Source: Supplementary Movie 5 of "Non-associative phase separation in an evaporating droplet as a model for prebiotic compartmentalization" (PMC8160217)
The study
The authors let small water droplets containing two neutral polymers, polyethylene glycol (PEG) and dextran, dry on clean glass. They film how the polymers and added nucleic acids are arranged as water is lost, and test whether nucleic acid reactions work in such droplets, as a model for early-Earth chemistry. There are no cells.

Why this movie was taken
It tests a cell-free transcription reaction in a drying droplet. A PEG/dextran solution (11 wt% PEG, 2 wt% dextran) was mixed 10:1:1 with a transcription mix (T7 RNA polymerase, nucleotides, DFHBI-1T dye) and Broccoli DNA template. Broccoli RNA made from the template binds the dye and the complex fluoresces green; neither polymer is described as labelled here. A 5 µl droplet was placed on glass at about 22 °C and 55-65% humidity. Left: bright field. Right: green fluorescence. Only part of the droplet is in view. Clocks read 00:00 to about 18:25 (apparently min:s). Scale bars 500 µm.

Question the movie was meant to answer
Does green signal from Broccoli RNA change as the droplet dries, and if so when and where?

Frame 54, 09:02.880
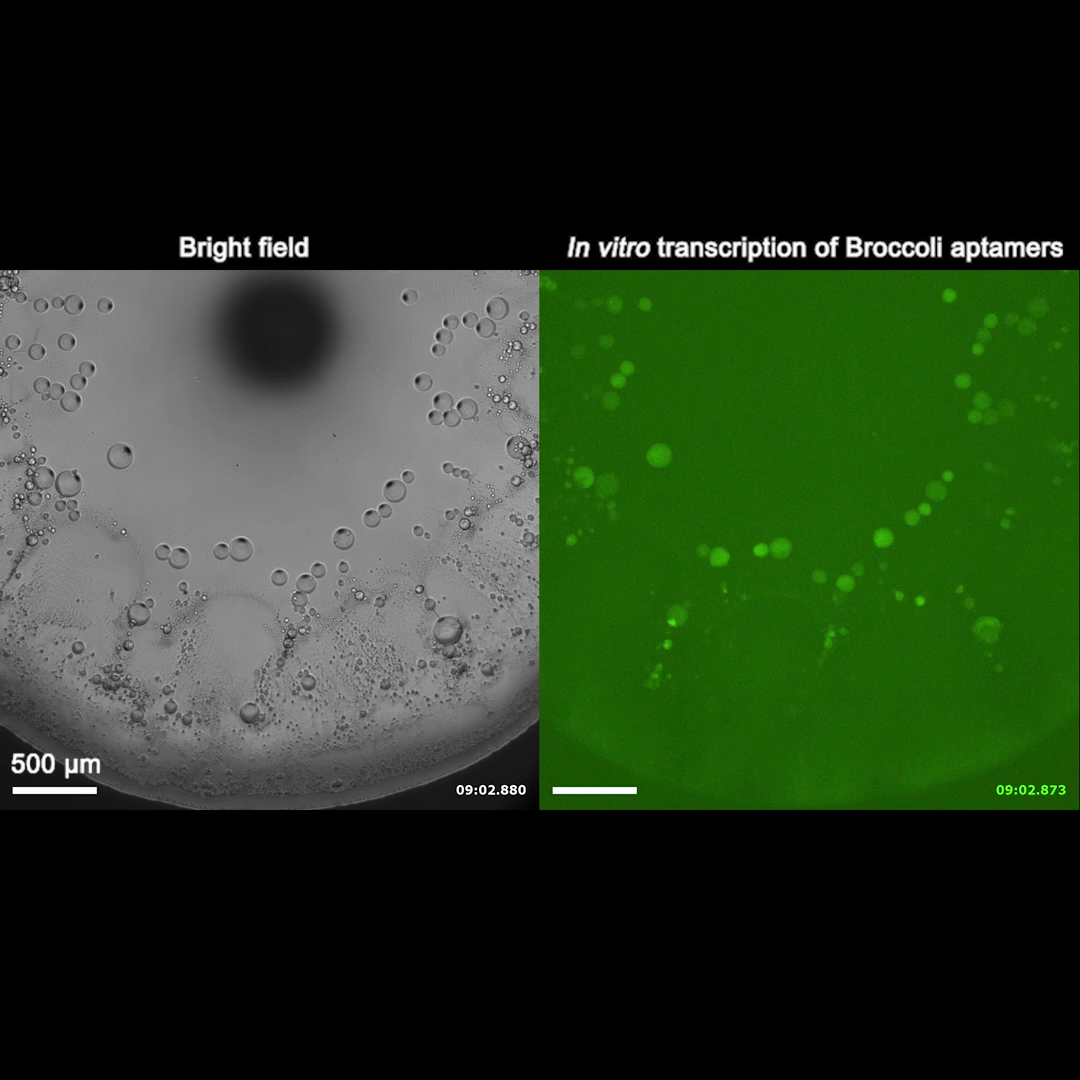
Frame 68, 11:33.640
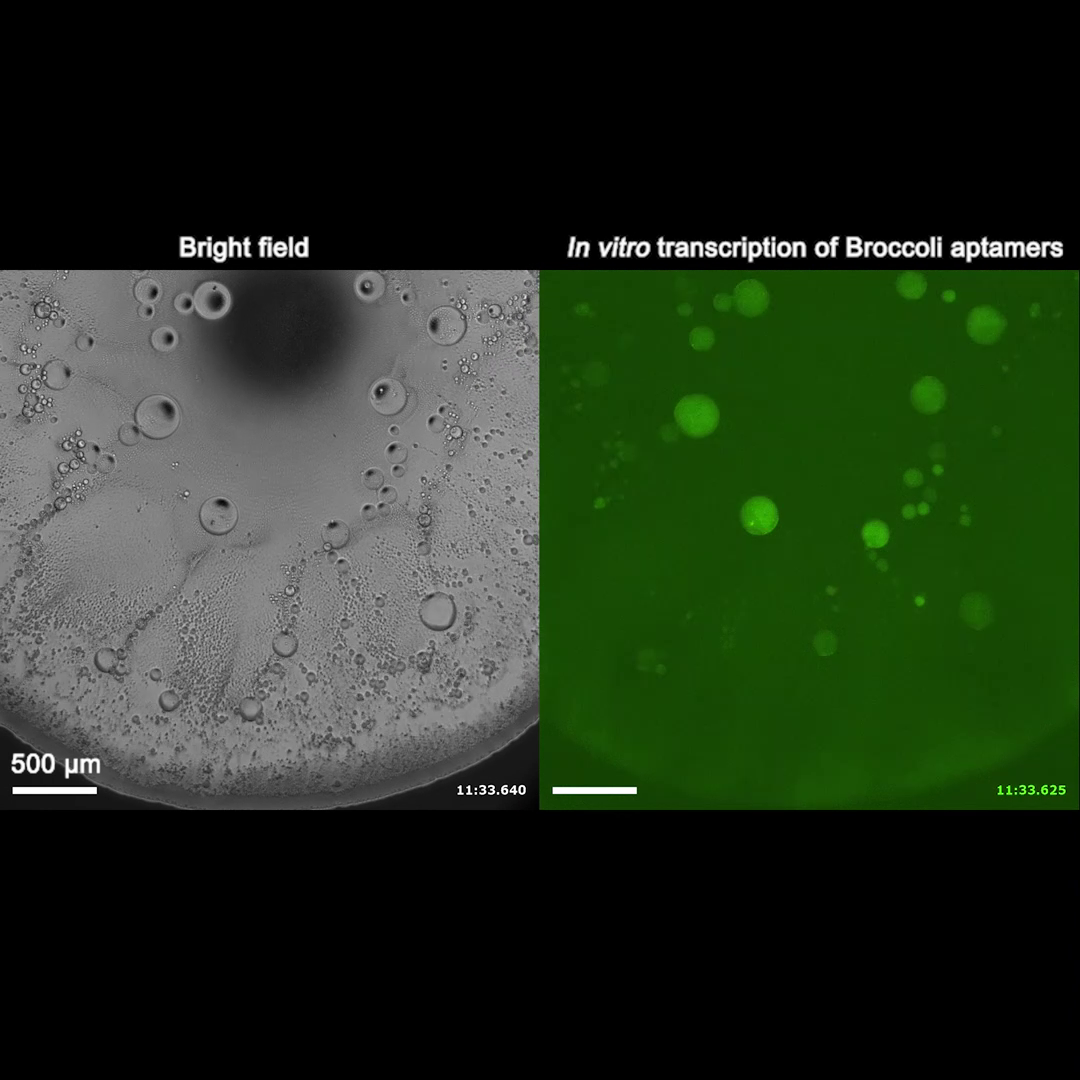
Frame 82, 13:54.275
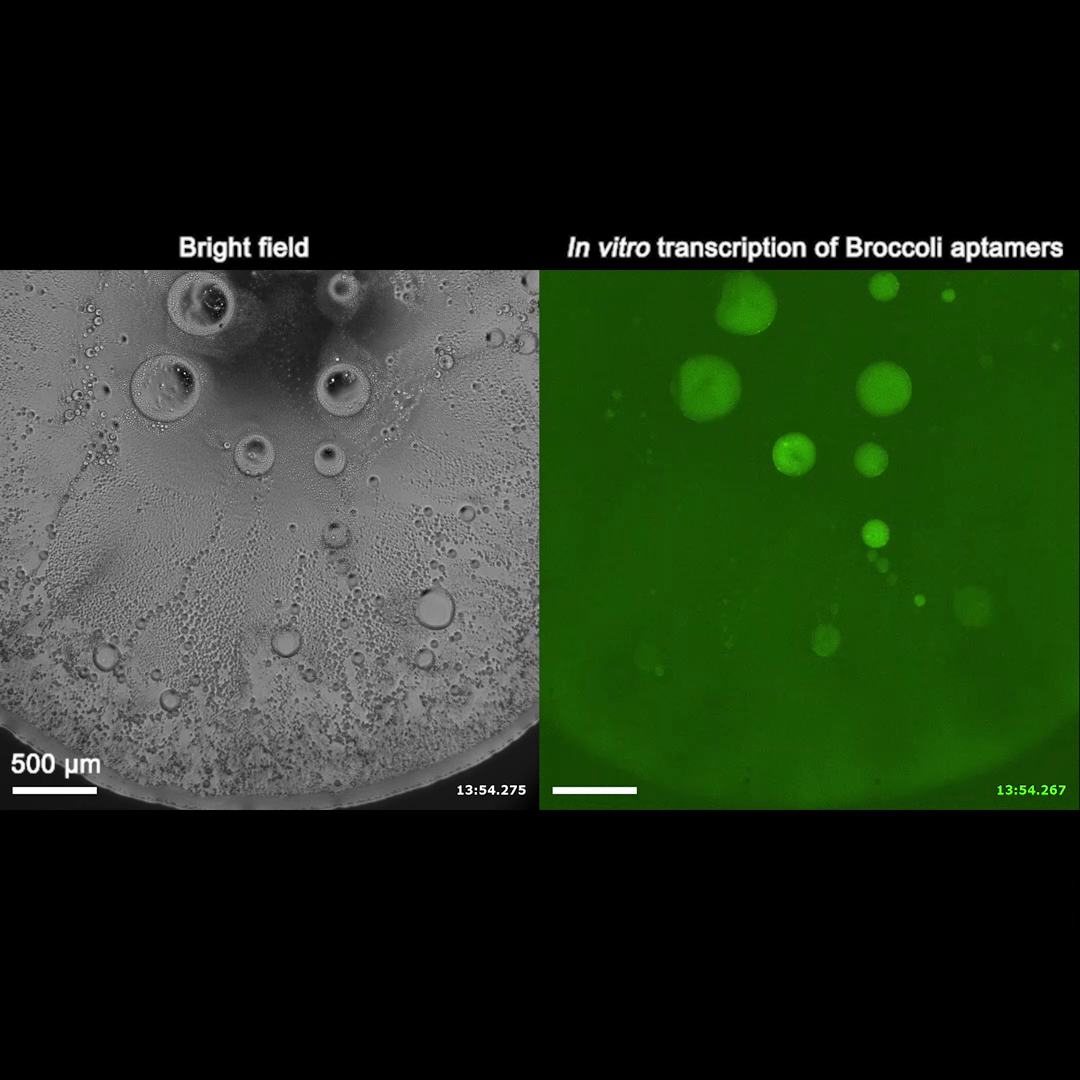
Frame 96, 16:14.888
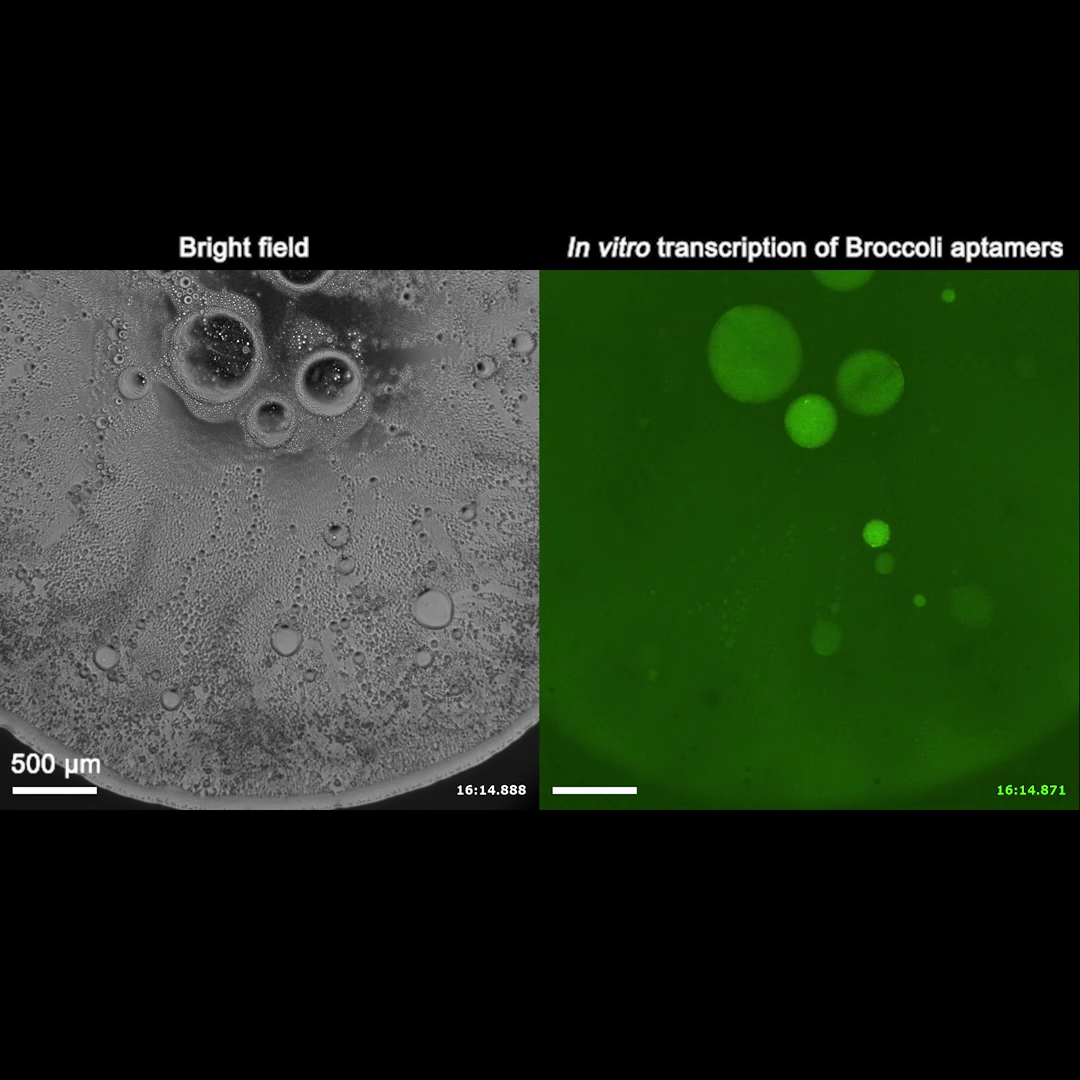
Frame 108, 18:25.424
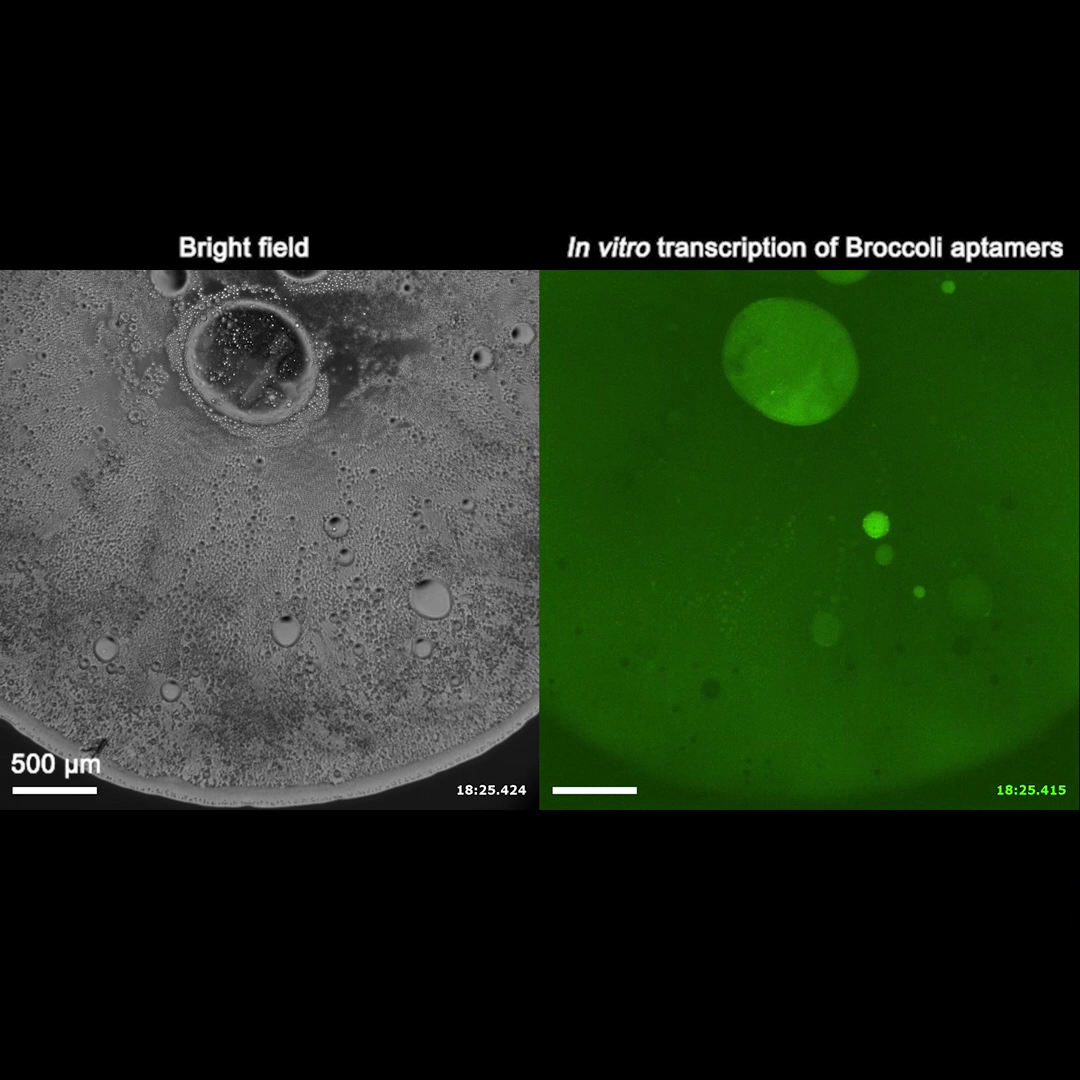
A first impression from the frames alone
Two drops sit almost touching for minutes without fusing or equalising, and only one brightens. The isolated bright drop and a fainter neighbour stay side by side from at least 13:54 to 18:25. Drops nearer the centre merge within tens of seconds of contact. In bright field both have grainy, beaded edges, as if coated by fine droplets. The bright one gains about 40% from 11:43 to 18:25 at constant area (notes), while the neighbour stays visibly dim. Inference: a shell of fine droplets, or pinning to the glass, may block fusion and keep the contents separate. Transcription only where template and enzyme were captured together could explain one gaining drop; uptake from outside should affect close neighbours more alike unless their composition differs. This pair is the movie's best internal comparison for local synthesis, but it is a single pair.

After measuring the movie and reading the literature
Stranded neighbouring drops keep a gap and unequal brightness
Two polymer drops stranded in a drying puddle stayed unequally bright for minutes, but they kept a gap, the dim one fused with other drops, and both brightened, so this one pair does not show that fusion was blocked or that RNA was made in only one drop.

The droplet dries to a thin film in which dextran-rich drops carry the green signal. The first reader picked one bright and one dim drop side by side and proposed that a coat of fine droplets blocks fusion and only the bright one makes RNA. The tests that would settle the cause (no polymerase, drop thickness, labelled polymerase) cannot be run on these files.

The pair is real and unequal through frames 68-108, but it is one pair. Two-disc fits keep the edges 8.6 px or more apart in 24 of 25 printed frames, about 75 falling to 55 um; the exception is frame 83, when a small drop lying between them merges with the dim one. The dim drop apparently fuses again at about frame 91, growing from 6.3 to 9.3 px in radius. So the named pair need not have a barrier.

One sight counts against that reading. Before merging, the small drop sat only about 3 px from the bright one, almost touching in bright field, for about 140 s without joining it. A local film there is not excluded. Near the centre, one pair stayed 14-19 px apart for about 60 s and fused when the gap closed; another fused within about 10 s of a 6.4 px gap, as the reader said of contact.

Both drops brighten: x1.42 and x1.27 from frames 69-76 to 101-108. After the first fusion, fits give x1.18 against x1.02, but fixed masks give x1.13 against x1.20, so even the ordering depends on method. The bright drop also shrinks in radius by about 3.5%. Of four other stationary drops two rise and two fall.

In Movie 4, where finished Broccoli RNA was added, one bright and dim pair lies within about 1 px for about 15 s at 2.5:1, then fuses. Unequal neighbours therefore do not require transcription, though the time is short. Its bright drop did not gain over about 30 s, which neither supports nor excludes deepening over minutes.

The source paper already describes drops that stop moving as the film thins and grow by fusing with new ones, near the rim; applying it here is inference. Fig. 4b shows the bright stranded drop, and a reviewer raised uptake from elsewhere. Supp. Fig. 9c was not viewed. RNA exchange in dextran/PEG takes seconds in 5-10 um drops and longer in larger ones.

Verdict: most likely an ordinary stranded pair; the cause of its brightening is untested.

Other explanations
1. A shell or film of fine droplets blocks fusion, about 15%. For: late beads at the bright rim; the close small drop that did not fuse with it. Against: beads appear late; neighbour's rim ends smooth; a gap separates the named pair; the dim drop fuses.
The next three concern the bright drop's gain and may overlap.
2. Transcription only in the bright drop, about 8%. For: fitted gain x1.18 vs x1.02 after frame 85; Movie 4's bright drop, without transcription, stays flat at about 202-218 over frames 85-107, though only about 30 s. Against: fixed masks reverse the order, x1.13 vs x1.20; the neighbour gained earlier; depth and fusion uncontrolled.
3. Rounding up, deepening or water loss, about 40%. For: radius shrinks; 2 of 4 other stationary drops gain 5-10%. Against: constant-volume deepening is only about 7% (inference); the other 2 fall.
4. Uptake of RNA or dye, or fusion of tiny droplets, about 35%. For: fine droplets surround it; RNA exchange through the PEG phase is known. Against: not seen directly; would be expected to feed neighbours too.
5. Flicker or display scaling as the whole cause, under 5%: ratio to background still gives x1.43.

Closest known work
Nearest: PMC8160217 (source, opened in parts): drops pinned as the film thins, growing only by fusing with new droplets; described near the rim, not for unequal pairs. What is left as new: only one pinned, unequal pair further in, a detail.
PMC4141154 (opened, passages): RNA 15-mer exchange in dextran/PEG, recovery half-life 8-20 s for 5-10 um drops, slower for 20-25 um. Ours are about 110-155 um wide and in a drying film.
PMC11338219 (opened, passages): coacervates made non-fusing by a crosslinked interface; charged and engineered.
PMC8954583 (opened, passages): drying dextran-PEG patterns set by wettability and pinning; more dilute, no nucleic acids.
PMC12348698 (abstract only): oil droplets coat dextran drops and prevent coalescence; deliberately added stabiliser.

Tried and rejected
Flicker reference outside the droplet: chosen regions were outside the panel and read 0. Movie 3 rim-drop control: FITC excesses near zero and unusable; Cy5 median late/early 0.97 from 7 drops, too few. Movie 6 drops outside the main drop: over frames 100-120 excess was 74 to 75 (range 72-84 in frames), 77 to 85 (peak 93) and 30 to 65, so 2 of 3 rose; that movie has its own reaction, so this is not a control. First crop of the central drops was too high and was repeated. Blob-list entries that were moving drops, timestamp or scale bar were ignored. The Movie 4 scale-bar reading was not used, so its gap is in pixels only.

